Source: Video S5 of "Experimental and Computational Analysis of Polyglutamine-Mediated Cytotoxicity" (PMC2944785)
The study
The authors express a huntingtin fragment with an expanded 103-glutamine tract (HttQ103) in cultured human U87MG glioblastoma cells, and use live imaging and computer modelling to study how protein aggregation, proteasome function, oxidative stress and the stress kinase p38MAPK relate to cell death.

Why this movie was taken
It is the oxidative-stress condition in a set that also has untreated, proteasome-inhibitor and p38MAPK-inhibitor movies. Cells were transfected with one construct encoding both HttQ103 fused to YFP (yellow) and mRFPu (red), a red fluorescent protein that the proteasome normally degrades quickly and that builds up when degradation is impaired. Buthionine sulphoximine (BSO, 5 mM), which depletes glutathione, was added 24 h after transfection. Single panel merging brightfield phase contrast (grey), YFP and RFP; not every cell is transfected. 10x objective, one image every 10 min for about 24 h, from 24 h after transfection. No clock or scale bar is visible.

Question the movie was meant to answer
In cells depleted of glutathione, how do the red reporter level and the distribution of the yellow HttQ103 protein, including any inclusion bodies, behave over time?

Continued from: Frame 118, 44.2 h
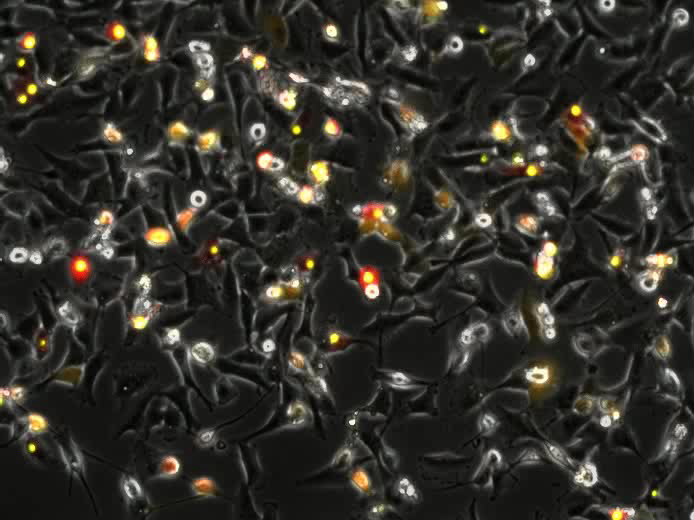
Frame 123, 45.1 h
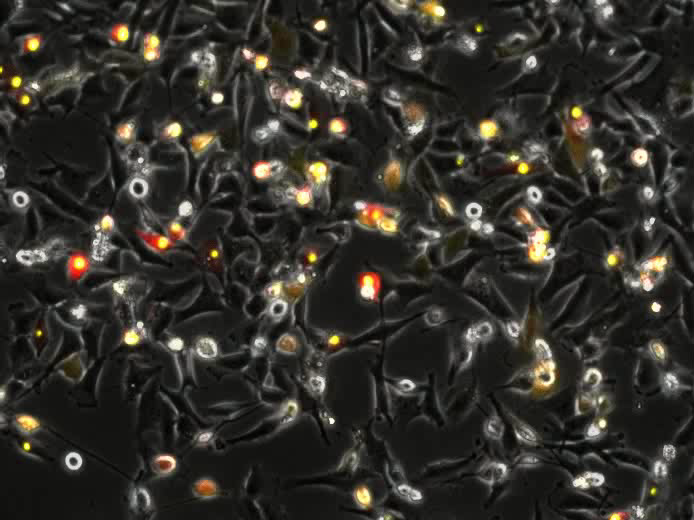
HttQ103 condensation has now reached both bodies at left-centre. The brighter cell is still an oval filled with mixed signal at 44.7 h, but by 44.9 h it holds one compact focus inside a strongly mRFPu-positive body that has drawn out to a point by 45.1 h. Soluble HttQ103 therefore emptied into the seed within roughly 10 to 20 minutes, while the undegraded reporter stayed in the cytoplasm. Its smaller, mRFPu-richer neighbour begins slightly earlier, a bright point at one end from about 44.5 h becoming a clear focus by 44.9 h. At upper left, a contracted expressing cell also condenses its HttQ103 at about 44.4 to 44.5 h, with mRFPu at its edge.

The inclusion-bearing daughter at upper right keeps its focus, and the strongly mRFPu-positive inclusion cell at left stays intact and becomes slightly angular. In the stacked pair right of centre, the phase-bright bodies turn irregular and lobed by 45.1 h, strengthening the reading of death.

The unlabelled ball beside the left-centre pair breaks into lumps at about 44.5 h and shrinks, resembling apoptosis. Other unlabelled cells keep rounding into smooth balls, at right of centre by 44.9 h and at lower left by 45.1 h, probably entering mitosis.

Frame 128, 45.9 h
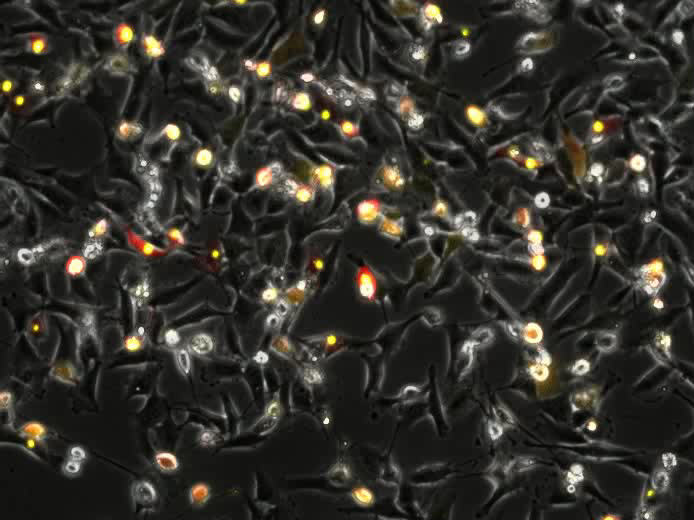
Expressing cells are now changing shape faster than HttQ103 is condensing, and no new inclusion is clear. The dim, elongated cell with diffuse HttQ103 in the lower right draws in from about 45.2 h, then becomes a smooth, bright ball between 45.8 and 45.9 h. Its sudden brightening is probably concentration rather than a burst of synthesis or failed degradation; mitosis or early death could follow. The angular expressing cell at upper left rounds similarly by about 45.8 h.

Inclusions again prove compatible with active spreading. The left-centre cell that condensed its HttQ103 by 44.9 h stretches its mRFPu-rich body around an intact focus, and an inclusion-bearing cell at upper right flattens mRFPu-rich cytoplasm from about 45.4 h. The long-lived mRFPu-positive inclusion cell at left, however, tightens into a small phase-bright ball.

The unlabelled lower-left ball becomes a doublet by 45.9 h, supporting mitosis, while one at upper left breaks into a chain of blebs, resembling apoptosis.

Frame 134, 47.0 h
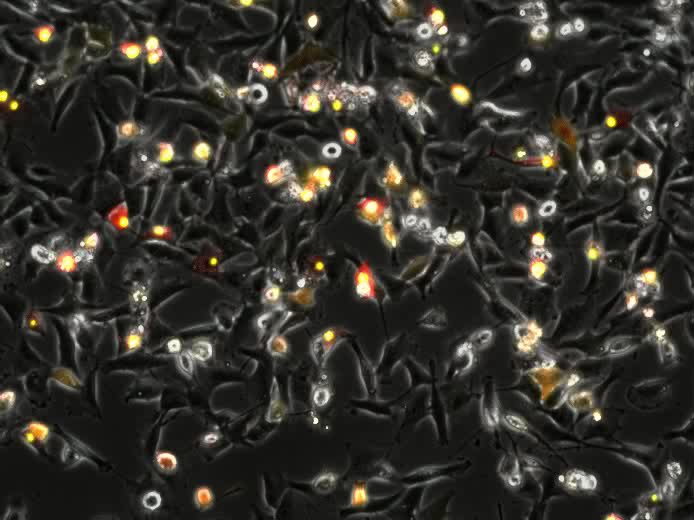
The rounded cell with diffuse HttQ103 in the lower right probably divides, though untidily. It stays a smooth, bright ball until it lengthens at 46.6 h, then splits by 46.8 h into two lobes of similar size, each carrying diffuse HttQ103 and mRFPu. The roughly 50 minutes from rounding to splitting match the mRFPu-rich cell that divided earlier at upper right. Blebs cover both lobes, and blebbing is common during cytokinesis in other cells, but apoptosis could also fragment a rounded cell, so the outcome depends on whether the lobes recover. No inclusion is visible in either.

The left-centre inclusion cell stays alive and motile: it draws its stretched, mRFPu-rich body into a wedge by about 46.4 h and carries its focus along. At upper right, another keeps a thin mRFPu-positive process extended from its focus. The long-lived inclusion cell at left, however, develops a rough, blebbed outline by about 46.8 h, so its many hours of tolerance may be ending, although neighbouring debris could add to this.

No new inclusion is clear. Among unlabelled cells, a ball right of centre becomes a doublet by 46.8 h, others round up, and the lower-left doublet flattens, so division continues.

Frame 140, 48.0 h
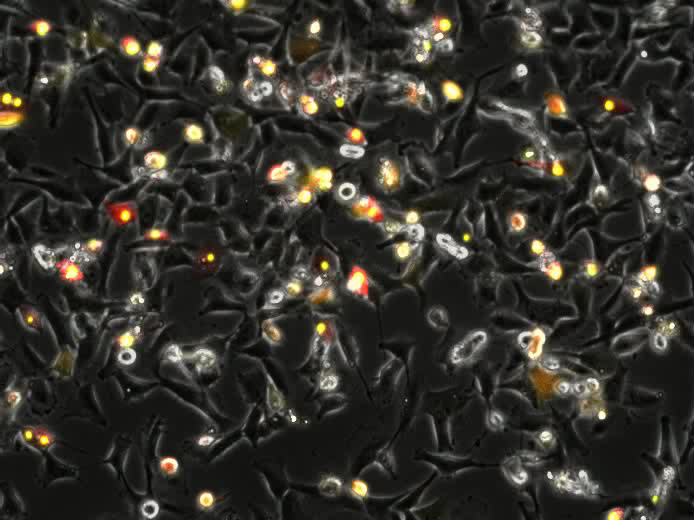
HttQ103 is still condensing as the movie ends. In the lower-left pair, one cell already holds a focus while its neighbour is filled with mixed signal at 47.1 h; by 47.3 to 47.5 h the neighbour has its own focus, with mRFPu left around it. Another inclusion forms at about 47.1 to 47.3 h beside a phase-bright chain right of centre, where a cell held dim, diffuse HttQ103 until then; it has no clear mRFPu body, probably because it expressed so little.

The lower-right cell that split at 46.8 h loses its blebs and becomes two smooth lobes by about 47.5 to 48.0 h, still without an inclusion, which favours division over death, although the lobes stay joined. The left-centre inclusion cell flattens its mRFPu-rich cytoplasm around an intact focus, so it is probably alive. The long-lived one at left stays blebbed but retains reporter, so its death is unconfirmed. At upper right, the sister that kept HttQ103 diffuse after the 41.4 h division contracts and brightens by 48.0 h, with its fate unseen.

An unlabelled mid-field ball becomes a doublet by 47.1 h, while lower-right cells crumble into granular debris. After 24 h in BSO, division and death still coexist, and mRFPu remains high in cells both with and without inclusions.

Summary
U87MG cells make HttQ103-YFP and mRFPu from one construct. HttQ103 stays soluble until a seed captures it, whereas mRFPu stays scarce only while proteasomal degradation matches synthesis. BSO should drain glutathione and add oxidative stress, though the movie measures neither.

At 24.0 h HttQ103 was mostly diffuse, one rounded pair of bodies already held compact HttQ103, and a few cells were mRFPu-rich. The first inclusion seen to form appeared by 24.5 h. Others followed asynchronously until about 47.3 h, each within about 10 to 30 minutes, leaving mRFPu in the surrounding cytoplasm. Many cells became mRFPu-rich, with or without inclusions.

Fates diverged. One strongly mRFPu-positive cell kept its inclusion from about 28.1 h, rounded reversibly, and blebbed only by 46.8 h. Some expressing cells blebbed or faded without a resolvable inclusion, as by 31.8 and 35.4 h, while the pair with early aggregates lost its mRFPu but not its YFP at 32.1 h. Others divided (33.8 and 41.4 h, probably 46.8 h). Unlabelled cells divided and died throughout, so any BSO toxicity was neither uniform nor enough to stop proliferation.

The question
The movie answers partly. Under BSO, HttQ103 moves from mainly diffuse to many inclusions: in the fluorescence-only version of this field, compact foci rise from about 4 (24.0 h) to 20 (34.4 h) and 48 (48.0 h). That version's caption speaks of no inclusion formation, which these frames do not bear out. mRFPu becomes prominent before and after inclusions form and stays outside the foci. Outside the foci, the ratio of mRFPu to YFP signal rises from about 1.4 to 2.2. In the left inclusion cell, displayed mRFPu summed over the cell rises more than threefold between 29.5 and 37.8 h, so contraction alone cannot explain it; lagging degradation or continued synthesis can.

None of this is shown to be specific to BSO. The untreated companion movie rises from about 17 to 73 foci, and its mRFPu-to-YFP ratio outside them from about 1.3 to between 2.1 and 2.5. Each condition is one field, with different starting expression and possibly different display scaling. These movies therefore show no obvious acceleration of aggregation by glutathione depletion, and testing an effect on reporter or death needs calibrated single-cell measurements.

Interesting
1. A cell rich in mRFPu and diffuse HttQ103 divided at 41.4 h; one daughter had an inclusion by 41.8 h, whereas its sister kept HttQ103 diffuse to the end. Mitosis may sometimes permit seeding, or one daughter may have inherited a small seed, or the timing may be chance: cells splitting at 33.8 and 46.8 h showed no inclusion within about an hour. I am sure of the sequence, not of a link. Lineage tracking could compare inclusion rates after division with those in undivided cells matched for HttQ103.

2. Reporter and inclusion can separate in both directions. A small contracted cell at upper mid-left brightens strongly in mRFPu from about 32 to 37.6 h with little HttQ103 and no inclusion, while a small focus at lower right, formed in a dim cell by 25.9 h, shows almost no mRFPu. Failing degradation without aggregation could explain the first, and low expression or leakage from a dead cell the second. The contrast is clear, its cause uncertain. A stable co-expressed reference protein and a viability dye would separate these.

3. Three separate foci near the upper left margin arose at 39.9, 41.3 and 42.1 h from adjoining diffuse cell bodies, and one later moved away, so crowded neighbours are more likely than several seeds in one cell, though two could share a cell. Confidence is moderate; a membrane marker and confocal imaging would decide.

